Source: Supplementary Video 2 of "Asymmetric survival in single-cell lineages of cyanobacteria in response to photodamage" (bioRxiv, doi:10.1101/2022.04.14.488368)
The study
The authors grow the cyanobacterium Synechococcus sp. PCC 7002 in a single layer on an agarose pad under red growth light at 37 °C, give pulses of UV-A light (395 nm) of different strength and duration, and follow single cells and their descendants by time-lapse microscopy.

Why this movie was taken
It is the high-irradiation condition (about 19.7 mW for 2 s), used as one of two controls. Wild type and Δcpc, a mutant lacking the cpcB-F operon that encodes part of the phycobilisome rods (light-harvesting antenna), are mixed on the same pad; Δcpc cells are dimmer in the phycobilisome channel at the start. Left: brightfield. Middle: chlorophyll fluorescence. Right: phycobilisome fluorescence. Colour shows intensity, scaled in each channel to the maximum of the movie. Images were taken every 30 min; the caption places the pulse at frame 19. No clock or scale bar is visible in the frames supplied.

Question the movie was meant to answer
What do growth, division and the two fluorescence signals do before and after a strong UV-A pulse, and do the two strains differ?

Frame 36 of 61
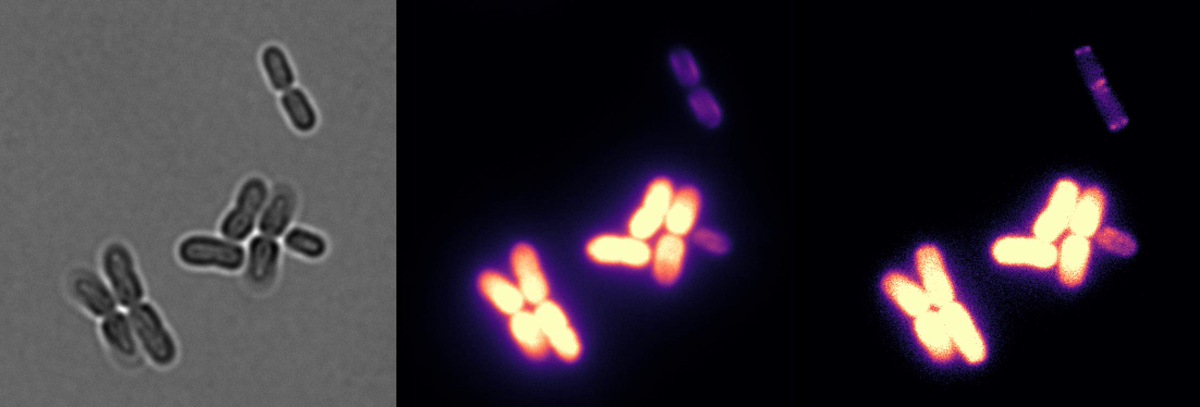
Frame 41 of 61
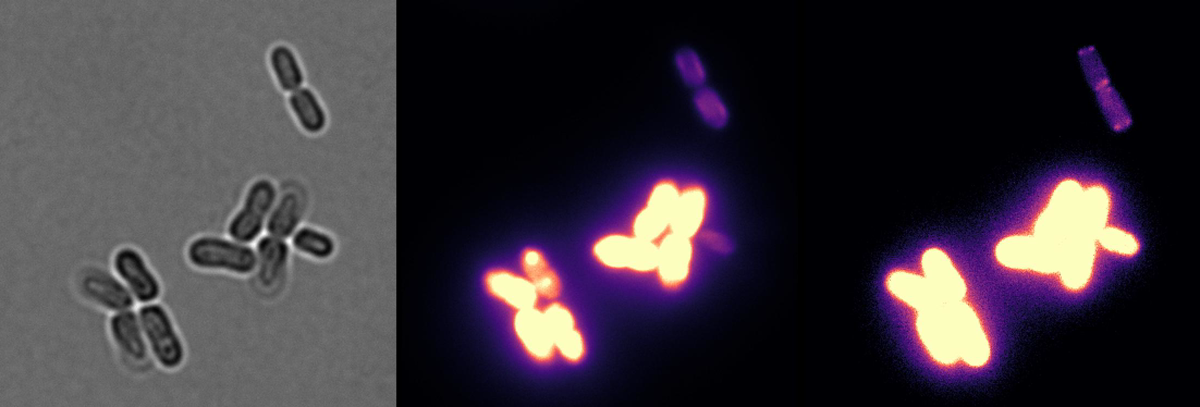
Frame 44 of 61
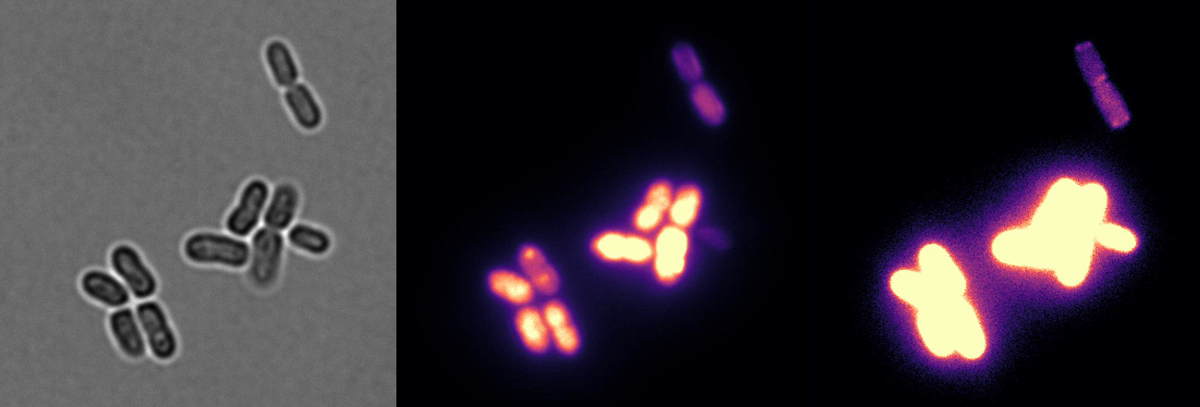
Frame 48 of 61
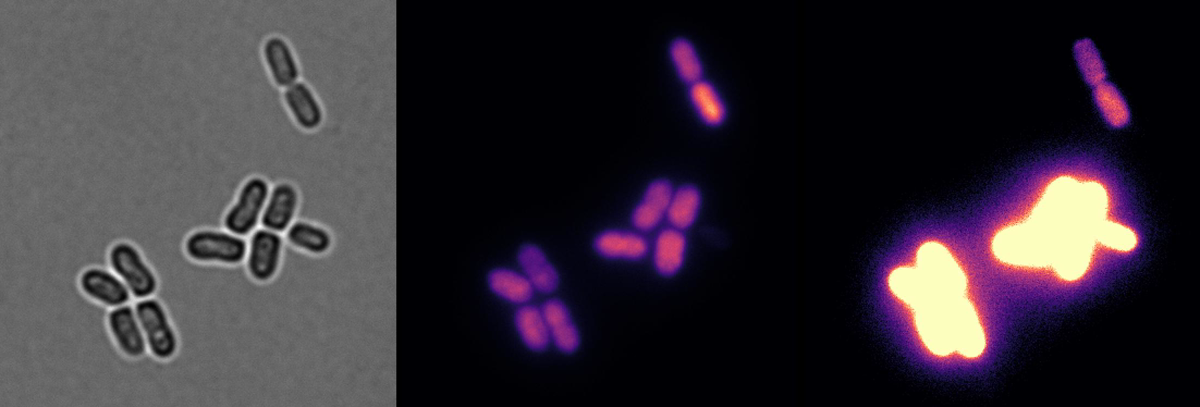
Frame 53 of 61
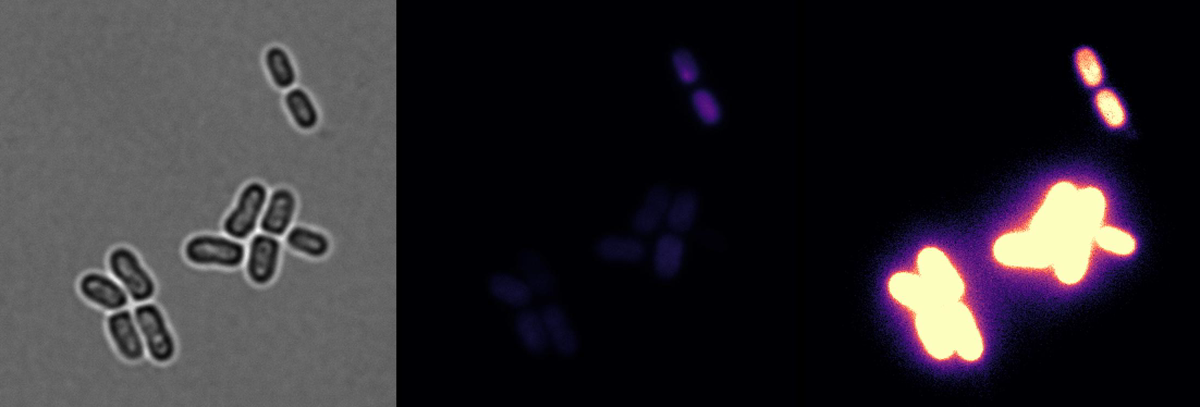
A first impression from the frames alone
Rodless cells brighten in order of distance from wild type, as if something diffusible spreads. Seen: the touching Δcpc cell fills with phycobilisome-channel signal from about frame 36 and reaches saturation within about 2 h (frame 40). The nearer daughter of the isolated pair begins its late rise in both channels around frames 42 to 44. The outer daughter follows, clearly by frames 47 to 48, and needs several more hours to saturate. Onset and rate both follow distance from the wild-type group. Known: phycobiliproteins are water-soluble, and damaged cells can release peroxide and other reactive species. Inference: a mobile factor could act in one of two ways, either as leaked phycobiliprotein taken up by permeable cells or as a damage signal that speeds uncoupling of the cell's own cores. The touching cell began before any wild-type cell visibly collapsed, so a small toxic signal or a subtle early leak fits better than bulk release. Three mutant cells could show this order by chance, and the outer daughter collapsed before the nearer one, which weakens a simple gradient.

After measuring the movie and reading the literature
Early-brightening mutant cell was weak before the pulse
Of three antenna-mutant cells in this movie, the one touching wild-type cells brightened hours before two distant sisters, but it was also the only one already growing very slowly before the UV-A pulse, and the two sisters brightened almost together, so the movie does not show a signal spreading with distance.

The first reader saw rodless (Δcpc) cells brighten in order of distance from wild type after a lethal UV-A pulse and suggested a spreading factor. The tests that would settle this, pure Δcpc pads and many cells at known distances, cannot be run on these files. There are three Δcpc cells in two colonies.

One part holds. The single cell touching wild type leads: after stray-light removal its phycobilisome signal doubles at frame 36, against 41 and 42 in the isolated sisters, and it collapses at 36 against 50 and 49. The graded order is not established. The sisters are near-first by 0-2 frames at most signal levels, but collapse in the reverse order, and frame-wide jumps shared by both make such lags unreliable.

The early cell was different before any damage. Over frames 1-19 it gained 20% in area without dividing, while the pair's mother gained 121%. It also rose and collapsed before any of the eight wild-type cells collapsed. The simplest reading is cell-autonomous damage with variable timing, led by an already weak cell. That weakness caused the early death is untested: contact and slow growth coincide in one cell.

My first idea, that brightening follows collapse, is only partly right. In the touching cell the steepest rise starts at collapse; the sisters brighten beforehand. Its signal shows no front from the contact pole, but images 30 min apart would miss a fast one.

In Video 3, wild-type cells saturate beside six Δcpc cells. Five stay dim; the nearest rises from 18 to 33 of 255, partly glare, although it keeps rising slightly as its gap widens. It also holds the colony's only chlorophyll spot, matching the paper's single arrested Δcpc cell. These points mildly favour a neighbour effect. The spot, however, appears before the nearest wild-type cell peaks, and living cells do not test uptake by dead ones.

The paper, the only one I opened, already plots the late Δcpc rise in Fig 2m-p, with wide spread and asynchronous sisters with no wild type in the crop, and attributes it to phycobilisome detachment. It does not examine distance. Nine searches found no report of such spread.

What is left is one cell. It is earlier than the published traces, by eye, and its light spill is at least twice the isolated sister's and close to that of the brightest wild-type tips. Pigment uptake is possible but weakly supported, given saturation, glare and a rise that precedes wild-type collapse.

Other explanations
1. Diffusible damage signal from WT speeds Δcpc collapse: about 9%. For: the 1 contact cell is early, and damaged WT could signal before visible collapse. In Video 3 the nearest Δcpc cell is the one with a bright chlorophyll spot; the paper calls its spotted cell the only Δcpc cell that stopped growing. Against: sisters nearly simultaneous, collapse reversed; the spot is visible by frame 44, before the nearest WT chlorophyll peak at 48. WT quartet timing tests spread from the Δcpc cell to WT, not the reverse, so it counts little.

2. Phycobiliprotein leaked by WT enters a permeable Δcpc cell: about 8%. For: near-WT light spill, reached within hours of its own collapse. Against: the rise precedes every WT collapse; intact Δcpc cells near dying WT do not fill, though this does not test dead ones. The absence of a front from the contact pole is weak evidence, because a protein could cross a cell well within the 30 min between frames.

3. Stray WT light: about 2% as the whole cause. It adds roughly 12-30 units before frame 38 but cannot make a sharp-edged saturated cell.

4. Misclassified pigment-poor WT cell: about 3%. In frame 1 it matches the Δcpc mother (chlorophyll 39 in both, PBS 0 in both; WT 68-74).

Chance: with two independent colonies, contact-first has probability about 1/2.

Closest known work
The only paper opened is the source preprint 10.1101/2022.04.14.488368 (no PMC id found). Same: late PBS rise in Δcpc cells after this pulse, attributed to phycobilisome detachment. Left as new: only the early, unusually bright single contact cell, which the paper does not discuss; the distance order itself did not hold up. Its reference 18, cited for mechanically induced photodamage with the same chlorophyll-then-PBS order, was not found in PMC and not opened.

Abstracts seen in search only, none opened: PMC4673099, uncoupled phycobilisomes contribute to cyanobacterial fluorescence, same optics but bulk and no neighbours; PMC2518951, energetic decoupling in single red-algal phycobilisomes, particles not cells; PMC6247811, phytoplankton including cyanobacteria make extracellular reactive oxygen species, plausible signal but no spread between damaged cells; PMC13228047, peroxide sensitivity in marine microbes, batch cultures.

Nine of ten searches were run. None returned distance-dependent brightening or phycobiliprotein transfer between cyanobacterial cells; the search covers only titles and abstracts of open papers.

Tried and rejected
Stray WT light as the whole cause: rejected by equal-distance halo subtraction. Repeated frames: no zero-difference pair found. Drift: registered. Front from the contact pole: not seen, but 30 min sampling makes this a weak test. Tight coupling of brightening to collapse, my first reading: weakened, because the sisters brighten before collapse and share frame-wide jumps. Collapse spreading from the touching cell into WT: its quartet is not earlier than the other. Automatic area tracking of the touching cell after the pulse failed (merged with the quartet), so only pre-pulse areas are used. WT tip spill varies widely because the brightfield edge is not placed reliably for all cells. Peak PBS cannot be read directly because the display clips at 255. No positive control for a diffusible signal exists in these files.

